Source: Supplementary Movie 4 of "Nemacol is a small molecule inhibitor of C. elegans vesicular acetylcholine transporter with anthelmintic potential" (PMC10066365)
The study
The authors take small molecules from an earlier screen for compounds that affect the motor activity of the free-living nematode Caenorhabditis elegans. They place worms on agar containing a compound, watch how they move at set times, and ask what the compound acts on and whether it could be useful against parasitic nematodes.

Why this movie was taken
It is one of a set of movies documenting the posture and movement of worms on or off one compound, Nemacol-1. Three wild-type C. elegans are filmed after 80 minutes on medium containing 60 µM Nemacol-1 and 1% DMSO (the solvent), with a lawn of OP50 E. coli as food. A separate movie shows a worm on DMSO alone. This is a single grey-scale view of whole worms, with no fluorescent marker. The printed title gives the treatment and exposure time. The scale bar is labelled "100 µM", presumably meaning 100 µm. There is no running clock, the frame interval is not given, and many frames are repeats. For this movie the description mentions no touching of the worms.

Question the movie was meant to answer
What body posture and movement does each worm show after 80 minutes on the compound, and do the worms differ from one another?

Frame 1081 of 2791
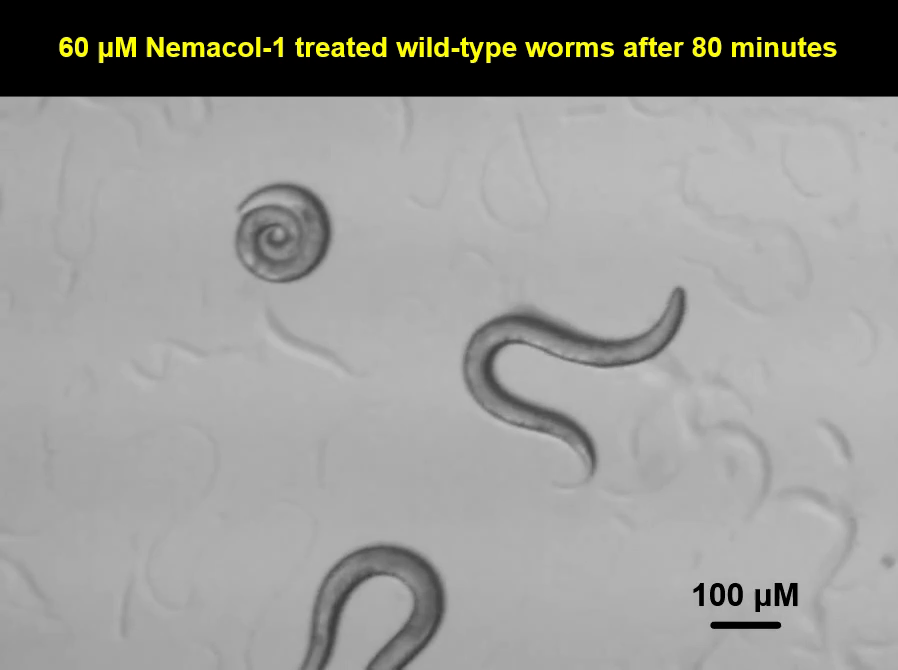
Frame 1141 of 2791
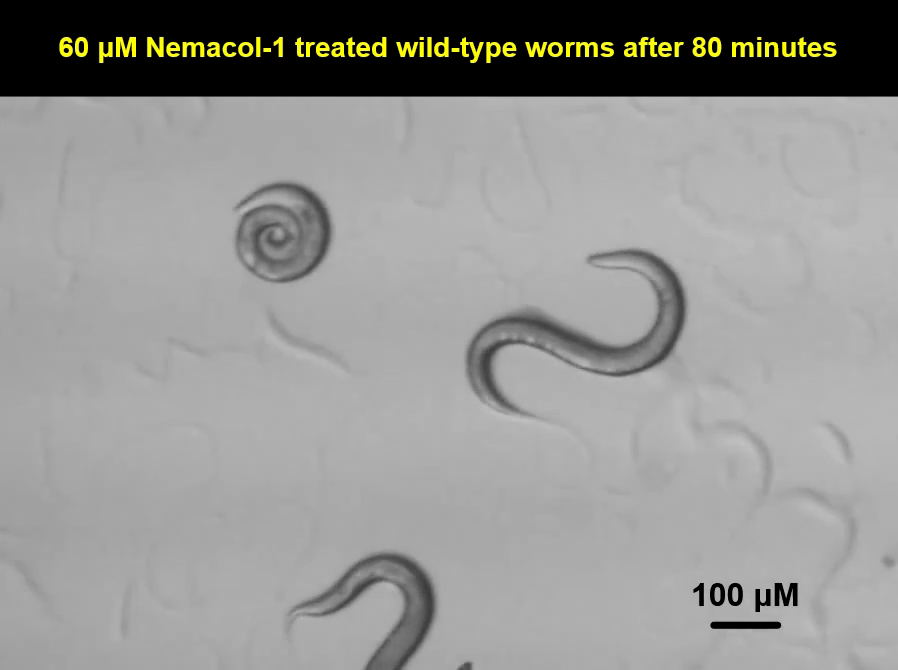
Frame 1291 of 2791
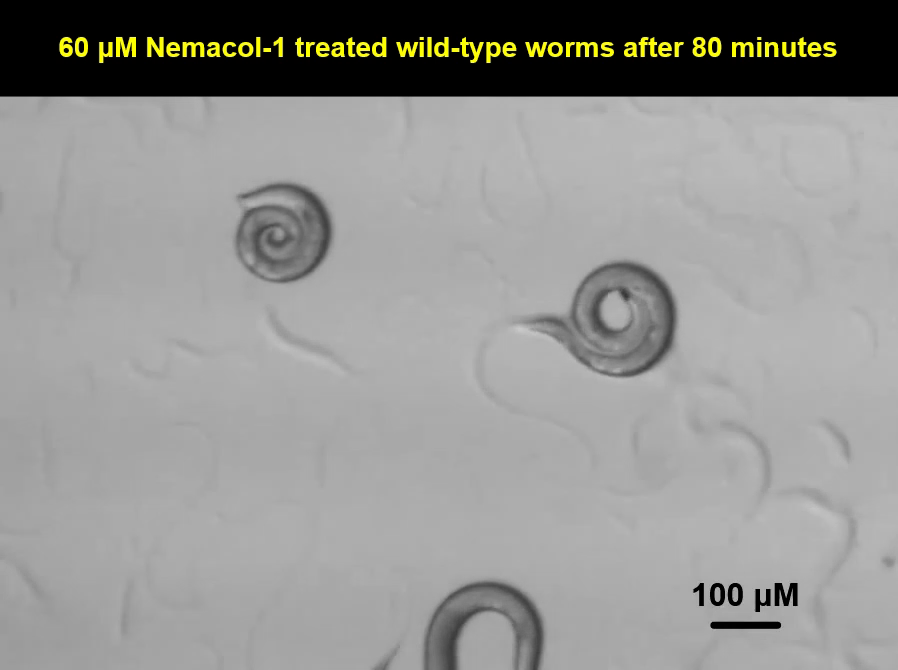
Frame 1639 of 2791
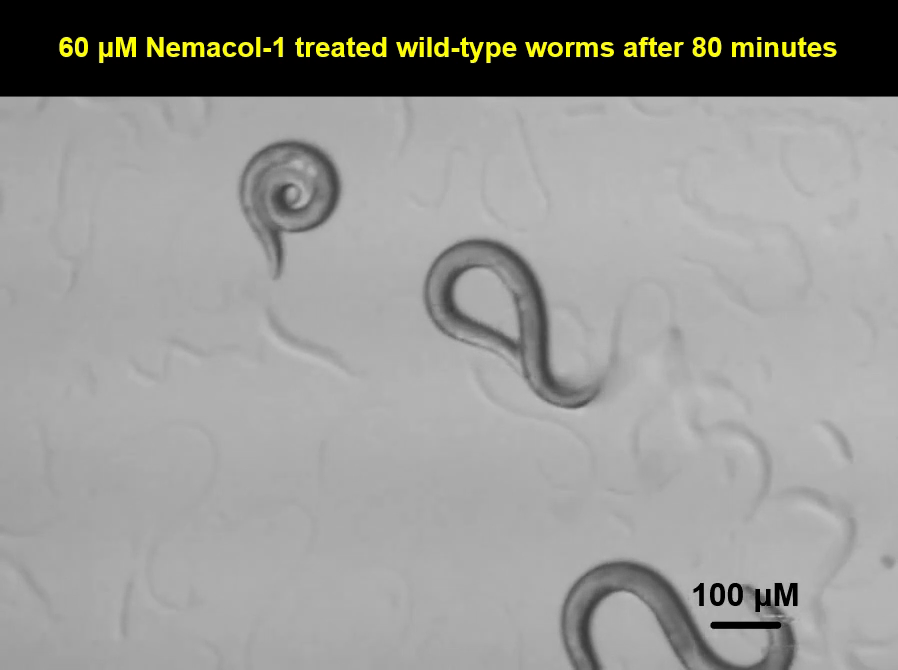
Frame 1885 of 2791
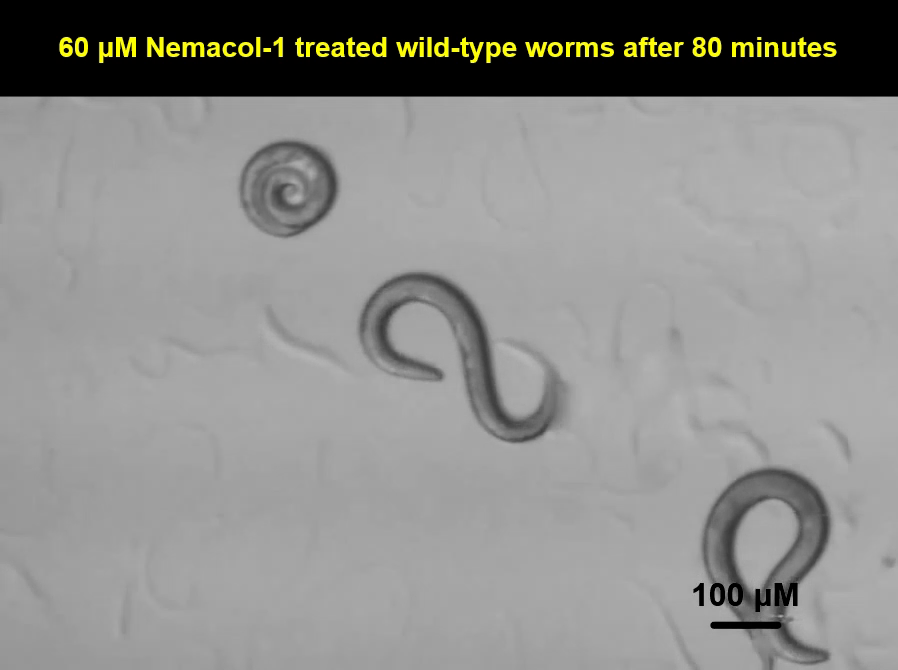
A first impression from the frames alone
The worm replaces one coil with another that looks the same but is bent to the opposite body side. Seen: the head starts as the outer end. It extends and hooks outward (1353) and becomes the centre of a new spiral (1432-1639), and the fine tail is wound in last (1671). Both spirals seem to wind the same way on the agar from outside to centre, but the end on the outside has swapped, so head-to-tail curvature is reversed. A still picture before and after would suggest one locked coil. Known: coiling is typical of C. elegans with weak cholinergic transmission. Inference: muscle on either side can hold a full coil, so the fault is more likely in ending or switching a bend than in one side being stronger. The coil could be a state the circuit falls into from either side.

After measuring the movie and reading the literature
Drugged worm re-coils toward its opposite side
In one drug-treated worm that looks locked in a tight coil, the head end unrolls, bends the other way and rolls up into a look-alike coil, so the head is now in the middle instead of outside.

What is missing comes first. No vulva or other side marker is visible, nothing records muscle or nerve activity, and the exact event occurs once: 1 event in 1 worm, and 0 of 5 other movies opened.

That event is real. After 80 minutes on Nemacol-1 one worm holds a tight spiral, nearly unchanged to frame 1251 (correlation with frame 1 at least 0.983). At about 1291 the outer end lifts, hooks away and rolls up as the centre of a second spiral. The former centre slides out, proves to be the thin tail, and is wound in last. Traced midlines go from about -750 degrees to about +490, so head-to-tail bending has reversed. The traces are by hand, so only signs are used.

The new bend fills one fifth of the body at 1331, two at 1371, three at 1441 and four by 1501. That resembles the travelling bend of crawling, made so deep that it closes on itself. The tail departs from this: it hooks back at 1601 (-168 degrees), and later pokes or loops out without the coil opening. The look-alike spirals need no further cause, since the two ends of an S roll up winding the same way.

A rigid roll cannot give opposite bends together in a flat body, but a travelling twist is not strictly excluded. 'Opposite side' is inferred, and dorsal or ventral is unknown.

Related behaviour: a neighbouring treated worm makes deep anterior bends of both signs (frames 236, 401, 481, 1201) and leaves a coil by crossing its own body. The Movie 5 worm makes three coils, signs +, -, -. So 2 other treated worms show deep bends of both signs, but regular alternation is not shown. The control crawls with shallow bends and makes one loop after touch.

The first reader's interpretation is partly supported. In this worm either bend sign can hold a coil, which argues against a fixed one-sided excess. The hold outlasted the switch (over 1,251 frames against about 210 for the front four fifths), so starting the switch seems the slow step. Why is untested: a late threshold, two stable states, self-contact and friction all remain.

In what I read, the paper scores coils over a few seconds and reports no side, release or head position. The nearest study already has head- and tail-centred spirals and dorsal and ventral coils in mutants. What is left is a single drug-induced case, and a caution that a still picture can hide a reversal.

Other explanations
1. Roll about the long axis, both coils on one anatomical side (about 8%). Against: both bend signs are present in one flat body at 1331-1441, so a rigid roll fails and a travelling 180-degree twist would be needed. For: no side marker.
2. Head and tail misnamed (about 3%). The late-wound end is thread-like. If swapped, curvature still reverses but the wave would run tail to head.
3. Worm swap, splice or mirrored footage (under 1%). Agar marks and posture are continuous.
4. Head turn and tail acting as separate events, not one travelling bend (about 15%). For: the tail hooks back at 1601 and later moves alone without the coil opening. Against: fifths 1 to 4 switch in order.
5. Two stable circuit states (possible addition, about 15%). Long holds at both signs fit; one event cannot separate this from a slow oscillator, self-contact or friction.
6. Outside trigger such as contact (about 5%). The neighbouring worm is separate at 1291-1351; no touch seen.

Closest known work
Nearest: PMC4595081 (opened by passages). In C. elegans coiler mutants it finds head-centred and tail-centred spirals, ventral and dorsal coiling, and static coils versus loopy succession of exaggerated bends. It says head-centred spirals are static and tail-centred ones release more rapidly. Left as new here: one worm under acute VAChT block going from a long-held tail-centred spiral to a long-held head-centred one of opposite bend. The long hold of the tail-centred coil differs from its general pattern, in 1 event.
PMC5030097 (opened): coiled turns in worms as body wave plus head-curvature pulse; large omega and delta turns ventrally biased. Brief turns, not held spirals.
PMC8560089 (opened): threshold-switching oscillator for head bending; no coils in the passages read.
PMC10066365 (source, opened): coiling scored, side not.
PMC8664489 (not opened, abstract): unc-17(e245) severely uncoordinated.

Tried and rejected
A dark bump beside the Movie 5 worm (2101-2472) looked like a vulva and would have given the side; rejected as probable debris, since a speck lies at almost the same plate position in frame 1758 with the body elsewhere. A frame clock from repeated frames failed: 1 near-identical pair among 559 kept frames, so durations are in file frames. My first version called the boundary monotonic to the tail and said worms alternate sides; a check and the +,-,- series in Movie 5 do not support either in full, so both were narrowed. Scoring the Movie 6 edge coil failed. Frame 2791 is black and was not used. Literature searches for coil side in unc-17 or VAChT-inhibited worms found none; this is a limited search.

